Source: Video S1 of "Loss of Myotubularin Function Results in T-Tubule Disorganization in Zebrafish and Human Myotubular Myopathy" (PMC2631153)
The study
The authors inject zebrafish embryos at the 1-4 cell stage with antisense morpholinos that lower myotubularin, a lipid phosphatase whose gene is mutated in human myotubular myopathy. They then examine body shape, movement and muscle structure over the first three days of development, and compare with patient muscle biopsies.

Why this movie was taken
It is the control recording for a test of spontaneous movement, made without touching the embryos. The embryos are at 24 hours post fertilization (hpf) and were injected with a control morpholino of random sequence, not found in the zebrafish genome. For this test, embryos were taken out of their chorions by hand and recorded about 5 minutes later, for 15 seconds, with a camera on a stereomicroscope. Single greyscale view of live embryos, three in the field, no fluorescent marker. No clock or scale bar is printed; the frame interval is not given, and it is not stated whether the 75 frames cover the full 15 seconds.

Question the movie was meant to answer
Do control embryos move on their own at this stage, and if so, how and how often?

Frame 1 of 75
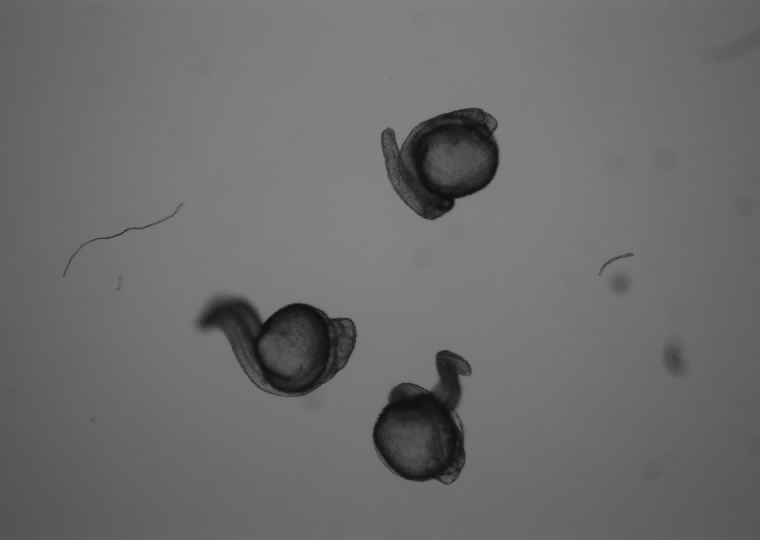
Each of these 24 hpf embryos carries a young motor system, with a spinal cord running along a trunk and tail built of segmented muscle, still attached to a large yolk that feeds it. In zebrafish of this age, electrically coupled spinal interneurons and motor neurons fire in spontaneous bursts, without needing touch or input from the brain. Motor neurons release acetylcholine onto the muscle fibres of one side, the fibres' excitation triggers calcium release from internal stores, and that side shortens, coiling the tail. Coiling is known to peak at up to about one per second near 20 hpf (PMC8492062) and to become rare by 26-29 hpf (PMC3525839), so even healthy embryos should rest between coils.

Myotubularin removes phosphate from PI3P and PI(3,5)P2, and mouse muscle without it has a disordered T-tubule system, part of the membranes that couple excitation to calcium release (PMC3156648). The control morpholino should leave it intact, so this movie sets the normal baseline for movement.

Here the three embryos have their heads curved over the yolk, with no chorion to confine them. The upper one's tail is doubled back beside its yolk, a lower one hooks its tail sharply near the tip, and the third tail is blurred, probably because it lifts out of focus or is moving. A single frame cannot separate active contraction from the natural curl of a recently dechorionated embryo.

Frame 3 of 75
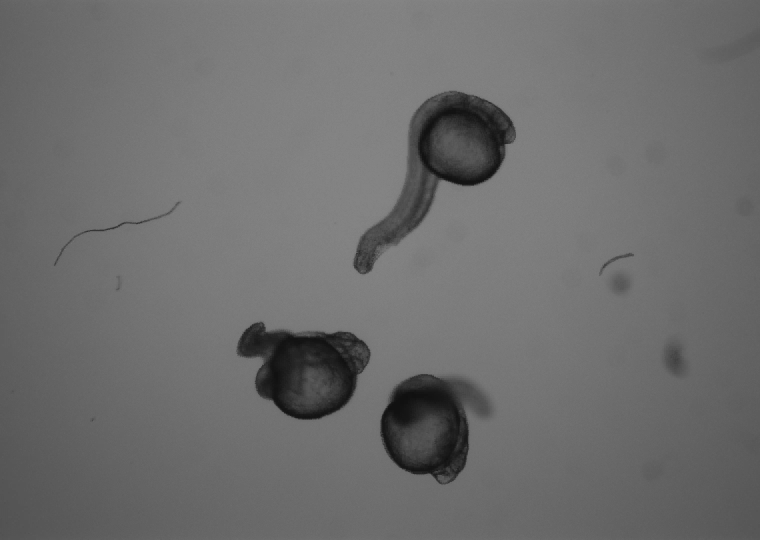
All three control embryos are moving their trunks and tails within three frames and without touch, so their spinal circuits are driving muscle hard enough to bend the body. The upper embryo begins with its tail folded back beside the yolk, stays bent in the next frame, then unfolds almost fully. This shows that the fold was a transient bend, not a fixed curl. Muscle on the contracted side has probably relaxed, letting the stiff notochord recoil, perhaps helped by contraction on the other side.

The middle embryo does the reverse: its tail extends, then bends back close to the yolk as the whole body rolls, probably in reaction to the tail's push on the water. The third embryo draws its hooked tail in beside the trunk, then the tip passes out of focus on the side toward the head. Water currents cannot account for these changes in shape. The embryos are in different phases, which fits each spinal cord generating its own rhythm. Handling five minutes earlier may have raised activity.

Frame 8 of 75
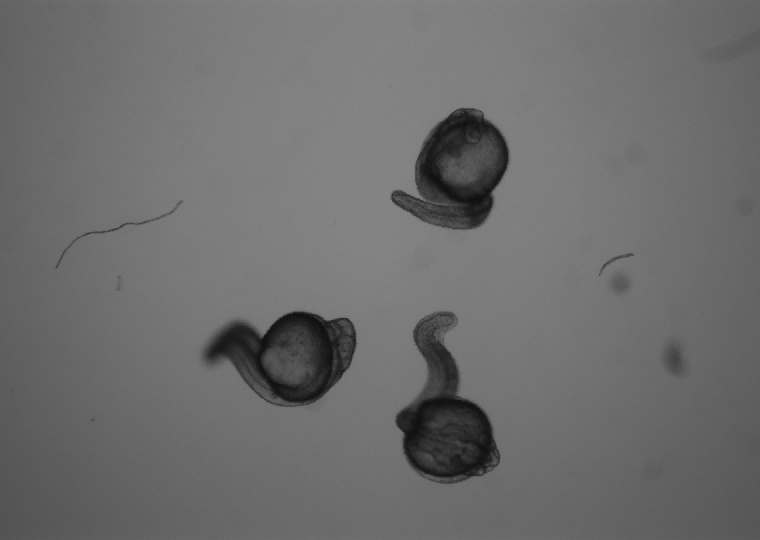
The control embryos coil repeatedly, so their spinal circuits can recruit trunk muscle, release it and recruit it again within a few frames. The upper embryo folds its tail to the yolk, straightens and stays extended for two frames with its muscle segments in view, then coils again. That brief pause fits muscle relaxing as calcium is pumped back into its stores, while the spinal network recovers before its next burst.

In other work, embryos near 24 hpf often coil in pairs, once to each side (PMC8492062), and crossed glycinergic inputs reach the side opposite a coil (PMC4179717). The upper embryo's two folds differ in just this sense. In the first, its head dips out of focus and the folded tail lies across the yolk's tail end; in the second, the head turns so that the eye shows and the yolk is clear. It rests on the same flank between them, so opposite sides probably contracted.

The middle embryo unfolds on its other flank, bends again with a roll, then partly re-extends. The third holds its tail close to the yolk for about two frames, lifts it out of focus, then rolls with its tail in a hooked S. These rests are shorter than I expected at 24 hpf, perhaps because of recent dechorionation or slightly younger embryos.

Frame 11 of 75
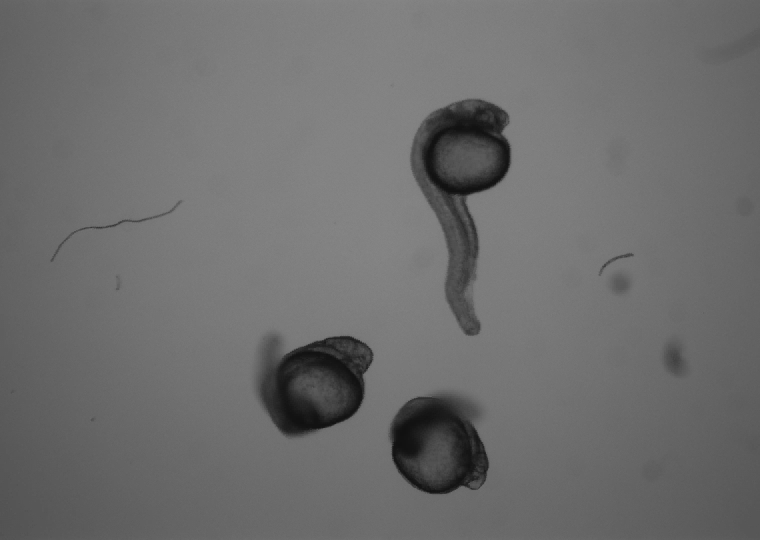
The control embryos bend faster than they straighten in this interval, which fits muscle being driven by a brief spinal burst and then released passively. The lower-right embryo goes from a rolled S-shape, its tail pointing toward the upper one, to tightly coiled over its yolk within one frame. It holds that pose for another frame, so muscle tone is probably sustained, then swings the tail out of focus while still folded.

The upper embryo uncoils gradually: its doubled-back tail first unwinds beneath the yolk, the trunk then straightens, and the tip opens last. Caudal muscle may relax later, or water drag may delay the thin, flexible tip. Elastic recoil of the notochord could supply the force.

The lower-left embryo finishes extending its tail with its body almost still, then rolls and kinks its trunk, and a frame later its tail is drawn in. Its muscle is releasing while a neighbour contracts, which again supports independent spinal drive. Because it rolls with each coil, the contracting side cannot be read in this animal.

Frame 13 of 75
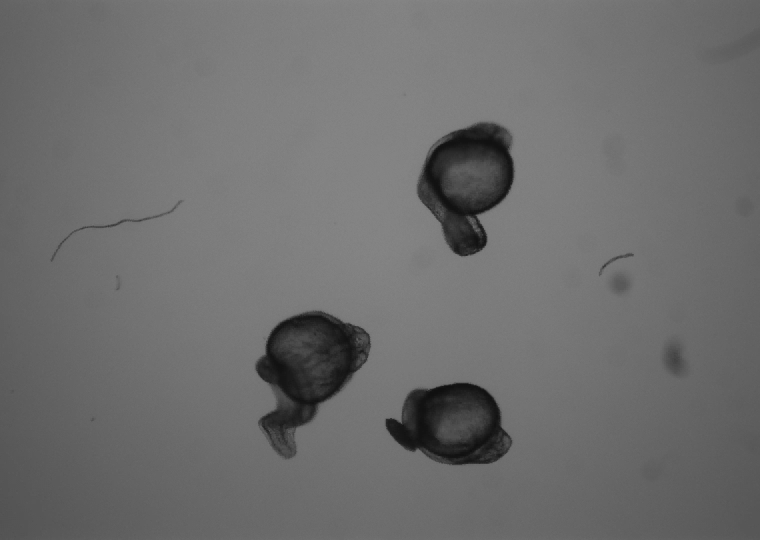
The upper control embryo fires another strong coil after its slow unwinding: its trunk goes from nearly straight to folded against the yolk in one frame, and has only begun to reopen in the next, with the tail still doubled back. A brief, synchronous motor burst followed by slower muscle relaxation would produce this. Its head dips out of focus, unlike in its previous coil, when the eye turned into view. The other side has therefore probably contracted.

The lower-left embryo swings its tail down, then rolls and bends its trunk near the yolk while the caudal tail kinks the opposite way. In other work, coils start rostrally and travel tailward, so the kink may mark segments not yet recruited. Water drag or muscle on the opposite side could also cause it.

The lower-right embryo takes up the same posture a frame earlier, its body rolled and its hook-tipped tail standing out in an S, and in the next frame the tail is tucked against the yolk. It looks like the start of another coil rather than an opening, so two animals now show a trunk bend with a lagging tail.

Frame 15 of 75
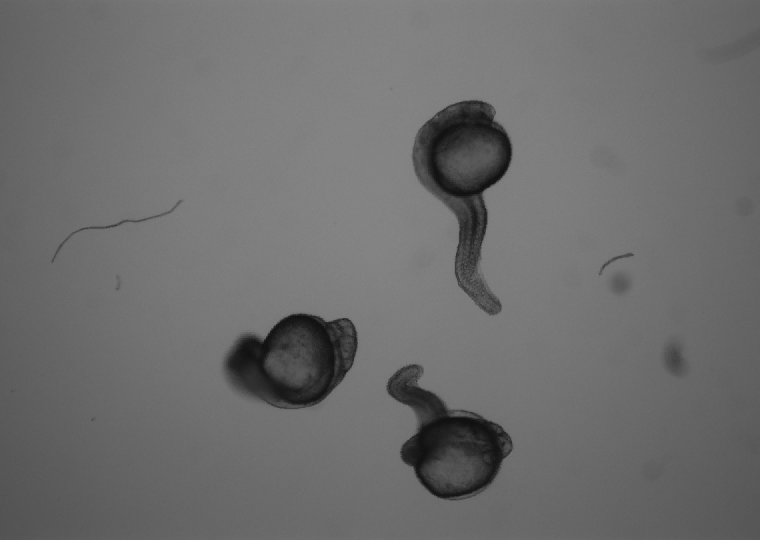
The upper control embryo releases its coil quickly and then rests: its tail goes from doubled back to nearly straight in one frame, and its muscle segments stay extended in the next with only a slight roll. My previous note's "slower muscle relaxation" covers only the frame in which the bend was held. Release speed varies, perhaps with how much opposite-side muscle assists notochord recoil.

Meanwhile the two lower embryos keep moving. The lower-left one draws its tail against the yolk, completing the coil that began as a trunk kink, then swings it out of the focal plane. The lower-right one lifts its tail out of focus, then rolls with its tail in a hooked S, so it has probably begun another coil only about three frames after the last. The roll shows how much force its trunk muscle delivers.

The upper embryo's caudal tip stays angled while the rest of its tail is almost still. Some tip bends are therefore probably resting posture, and only a kink that is followed by tucking points to segments not yet recruited. One embryo resting beside two active ones again fits independent spinal rhythms.

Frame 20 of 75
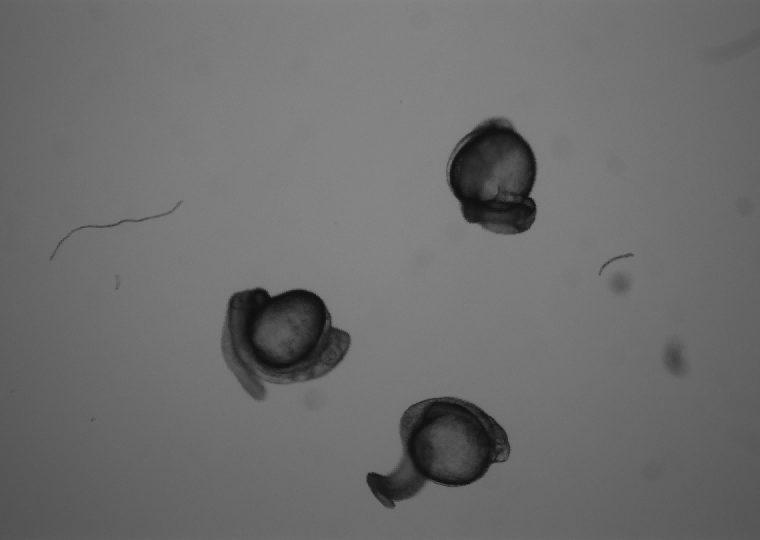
The upper control embryo is now coiling at near-regular intervals. Counting the previous coil, it folds in frames 12, 16 and 20, the first two bends each held or partly opened for a frame and followed by two frames extended. A fairly steady spinal pacemaker could produce this, with the pause reflecting slow recovery of the electrically coupled network, though coils between frames could be missed. The folds take turns in form: head dipped and yolk shaded in frames 12 and 20, head turned up and yolk clear in frame 16. The same flank faces us at each rest, so the two sides of the cord are probably bursting alternately.

The lower-left embryo extends its tail, then rolls and kinks its trunk in frame 17, four frames after its last kink, but reopens without visibly folding. Either that burst was weak or the fold fell between samples. It then doubles up in the same frame as the upper one. That coincidence slightly weakens the case for independence, but the lower-right embryo is uncoiled then, so a stimulus common to all three is unlikely.

The lower-right embryo's head and yolk stay almost fixed after its first roll, while its tail crosses its back, leaves focus and swings out behind. Seen from the side, left-right bends point toward or away from the viewer, so this sweep alone cannot prove alternation.

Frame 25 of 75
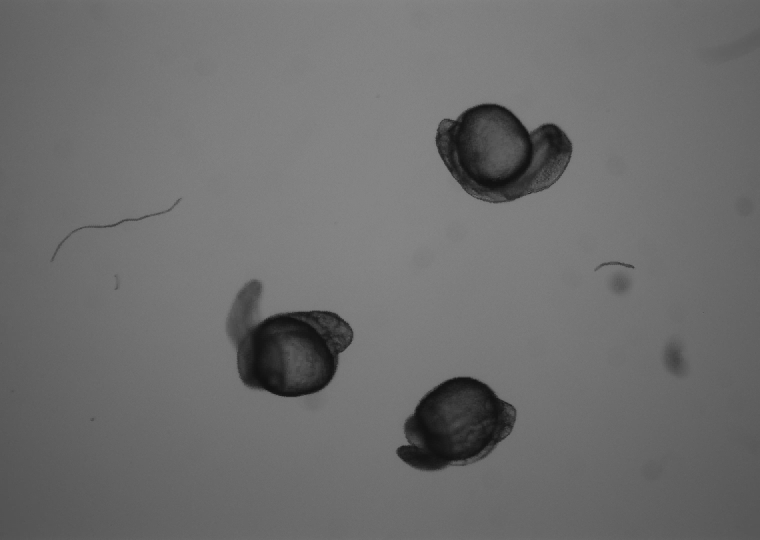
The upper control embryo's spinal network has fired again, four frames after its last coil, so the near-regular rhythm holds. Its tail opens in one frame and straightens fully in the next. The trunk just behind the yolk then bends while the tail tip still trails; the tail doubles back beside the yolk and finally tucks in closer. This sequence, from trunk to tip, supports recruitment of muscle from front to back, though drag on a passive tip could contribute. The head is turned up again, as expected if sides alternate.

The lower-left embryo stays folded for one frame, lies extended for two, then rolls and kinks its trunk as the upper one folds, the second such coincidence. The lower-right embryo holds its tail over its back for two frames. In that same frame its body rolls with the tail standing out behind, and a frame later the tail is tucked, so it too has probably begun a coil. All three therefore fire within about a frame of each other here, which makes independence less certain. They may just have similar intrinsic rhythms that have drifted together, or water motion or handling may influence them; coarse sampling could also disguise faster coiling.

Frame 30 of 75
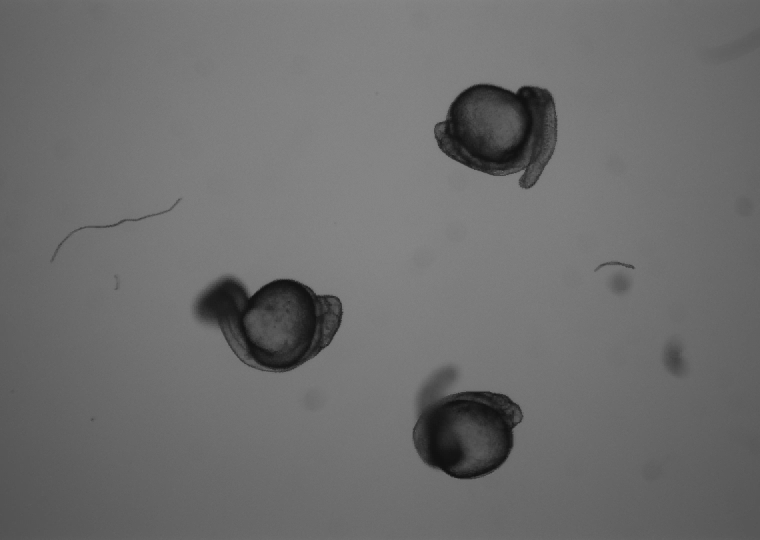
The upper control embryo's spinal network now fires sooner after each coil. Its trunk straightens for one frame, folds for two, straightens again and refolds, so folds start three frames apart rather than four and the two-frame rest shrinks to one. My near-regular rhythm therefore does not hold, either because the network's recovery time varies or because coarse sampling blurs it. The muscle keeps producing full folds despite the shorter rests, showing no visible fatigue.

This embryo's head dips away during the first fold and turns back the other way in the second, continuing the strict turn-taking of its earlier coils even at the faster pace. Because it lies on the same flank in between, bursts on alternate sides of the cord are the likeliest cause, though no frame shows the contracting muscle itself. Between coils its whole body is also slowly pivoting in one direction, so the two kinds of bend probably push unequally on the water or dish.

The lower-left embryo extends, with its segments in view, just as the upper one folds. It then coils a frame later, while the lower-right one rolls with a hooked S-shaped tail that is tucked in the next frame. These two therefore start coils together, and the upper embryo is out of step with both, favouring separate rhythms again.

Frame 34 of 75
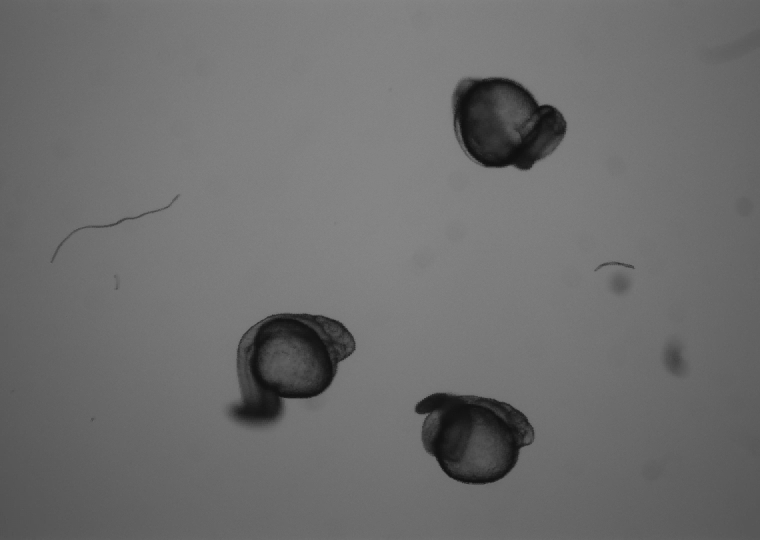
The upper control embryo's spinal network has fired again after the same three-frame interval, so its rhythm has probably shifted to a shorter period rather than become irregular, as I suggested last time. Its tail unwinds with the tip still hooked, straightens, then folds tightly within one frame, with the head dipped out of focus this time, so the alternation of its two kinds of fold continues. It holds that coil into the next frame, probably through continuing muscle activity or slow relaxation.

The lower-left embryo shows how much force its trunk muscle can transmit. Its tail extends, then kinks sharply as the body rolls and shifts. Its trunk ends on the other side of the yolk while its head still points the same way, so it has turned onto its opposite flank, as it has after most of its earlier coils. Each coil thus tends to undo the previous roll, which could follow from alternating sides or simply from the same side acting on a flipped body. Left-right comparison across this roll is therefore unsafe.

The lower-right embryo's tail switches sides and back in successive frames before pausing over its back. Alternating bursts could cause this, as could recoil between same-sided coils.

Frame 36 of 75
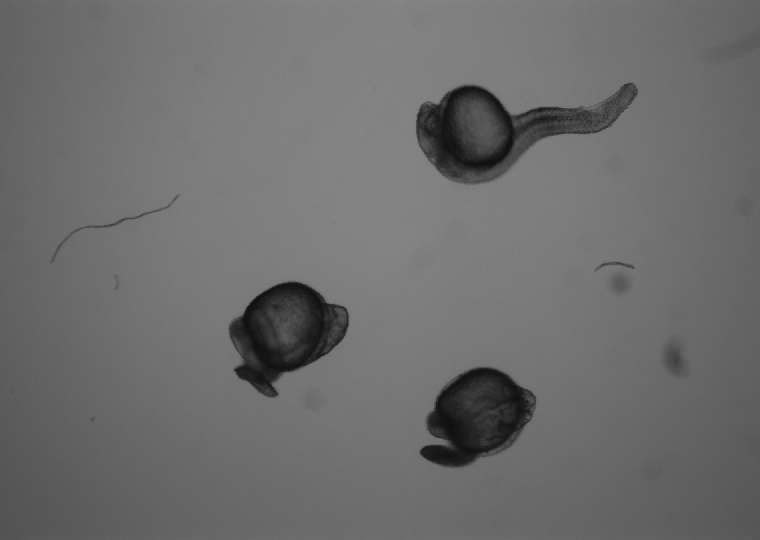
The upper control embryo's coil is releasing: after holding the fold, its trunk opens within one frame with the tail tip still hooked, and in the next frame the tip partly unbends. Its trunk muscle has probably relaxed, letting notochord recoil straighten the body, with the thin tip trailing through drag or later-relaxing caudal muscle. The tip hook is thus partly transient, with a smaller angle persisting when the tail is nearly straight.

The lower-left embryo's muscle does the reverse. Its tail, out of focus before, lies extended for a single frame, then doubles under as the body rolls yolk-up, so its spinal network has probably fired again after very little rest. The lower-right embryo swings its tail from over its back to behind the yolk, then folds it close and rolls in that same frame. These two coil together while the upper embryo is extended, so a trigger common to all three remains unlikely, though coupling between the two neighbours through water movement cannot be excluded.

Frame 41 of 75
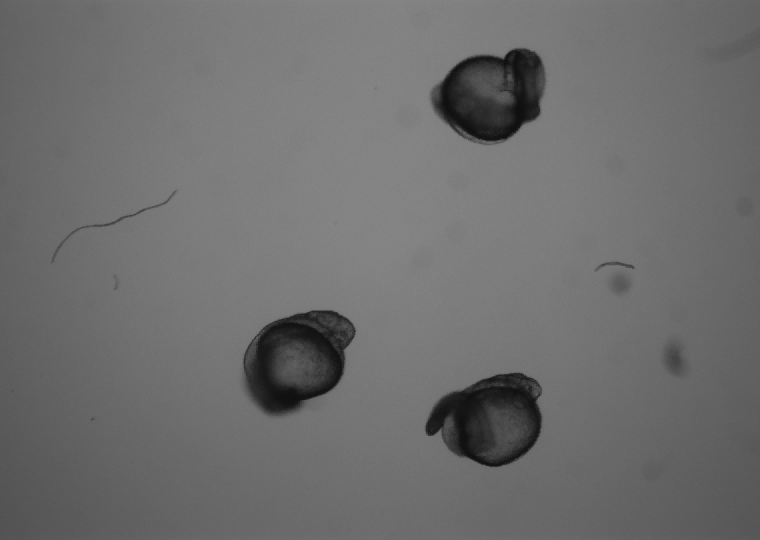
The upper control embryo's spinal network has returned to its slower rhythm. It folds, reopens with the tail still looped, lies extended for two frames, then coils again, so successive coils start four frames apart. I read the earlier three-frame intervals as a lasting shift to a shorter period, but they now look like a temporary variation in recovery time or an effect of coarse sampling. Its head turns into view in the first fold and dips out of focus in the second, so the sides probably keep alternating.

The lower two embryos uncoil nearly in step over three frames, trunk first with the tip still hooked, so their muscle is releasing gradually this time. All three lie extended together, then the lower-left embryo coils one frame before the others. Similar periods can drift into step by chance, but this weakens independence.

As the lower-left embryo coils, the lower-right one's tail reaches or overlaps it. Sensory neurons can already evoke coiling at this age in other work, so contact could have contributed. However, the lower-left coil comes four frames after its last, on its usual schedule, and the upper embryo, untouched, coils anyway, so contact is not needed to explain it.

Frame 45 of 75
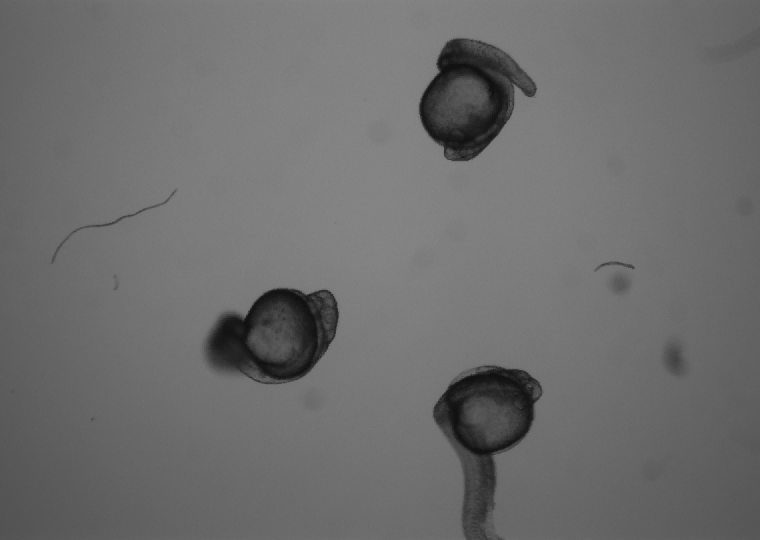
The upper control embryo's spinal network keeps to its slower rhythm. Its coil opens within one frame with the tip still hooked, the trunk lies extended with segments in view for two, and it then folds over the yolk as the head turns, again four frames after the last coil. Its muscle produces another full bend after many cycles, so excitation and calcium release still show no visible fatigue.

The lower-left embryo extends, then bends its trunk and rolls while the tail trails in an S-shape; a frame later the tail is tucked against the yolk, before it swings out of focus. This again fits recruitment from trunk to tail, though drag could shape the trailing part. It coils with no visible contact from its neighbour, so touch is not needed.

The lower-right embryo holds its bend for two frames, perhaps through sustained muscle activity, then unfolds gradually and is fully extended just as the upper one coils. The three are thus out of step again, favouring independent rhythms.

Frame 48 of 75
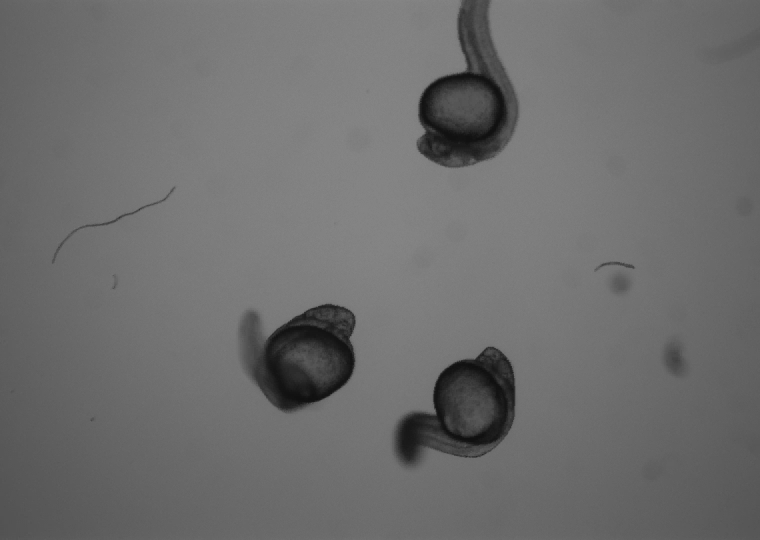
The control embryos' spinal networks keep firing one after another. The lower-right embryo goes from extended to tightly coiled and rolled in one frame, about five frames after its previous coil. It then holds its tail folded before partly releasing it, with the tip still hooked. The lower-left embryo extends for one frame, then rolls and kinks its trunk while the tail trails in an S-shape, about four frames after it last did so. The repeated S-shape makes trunk-to-tail recruitment more plausible, though drag on the tail remains possible. Small differences in network recovery time could explain how the embryos drift in and out of step without a shared trigger, although the sampling is coarse.

The upper embryo keeps its fold for a second frame, probably through lasting muscle activity, then opens completely in one frame and rests extended. Its muscle stays quiet while its neighbours coil and uncoil, which again suggests an intrinsic pause between bursts.

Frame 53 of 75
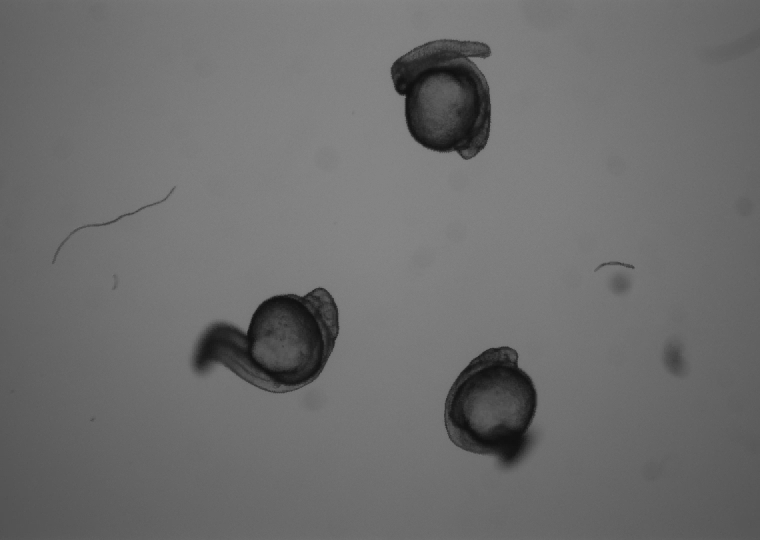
The control embryos' spinal networks fire in turn: the upper embryo coils, the lower-right one coils a frame later, the lower-left one the frame after that, and then the upper one again. This staggered order again fits separate intrinsic rhythms. The lower two coil about four frames after their previous bursts, while the upper one shortens from four frames to three, so its recovery time probably varies by around a frame.

The upper embryo's head dips out of focus in its first coil, but in the second it swings across the yolk until the eye shows. It lies on the same flank in the frames between, so a roll onto the other side cannot explain the difference; bursts on alternate sides probably can, as in its earlier pairs.

Coil duration varies too. The upper embryo releases its first fold completely within a frame but holds the next, and the lower-right one stays coiled almost unchanged for two frames, probably through prolonged muscle activity. The lower-left embryo extends with regular muscle segments in view before doubling up hard, so its muscle still responds strongly, without visible fatigue.

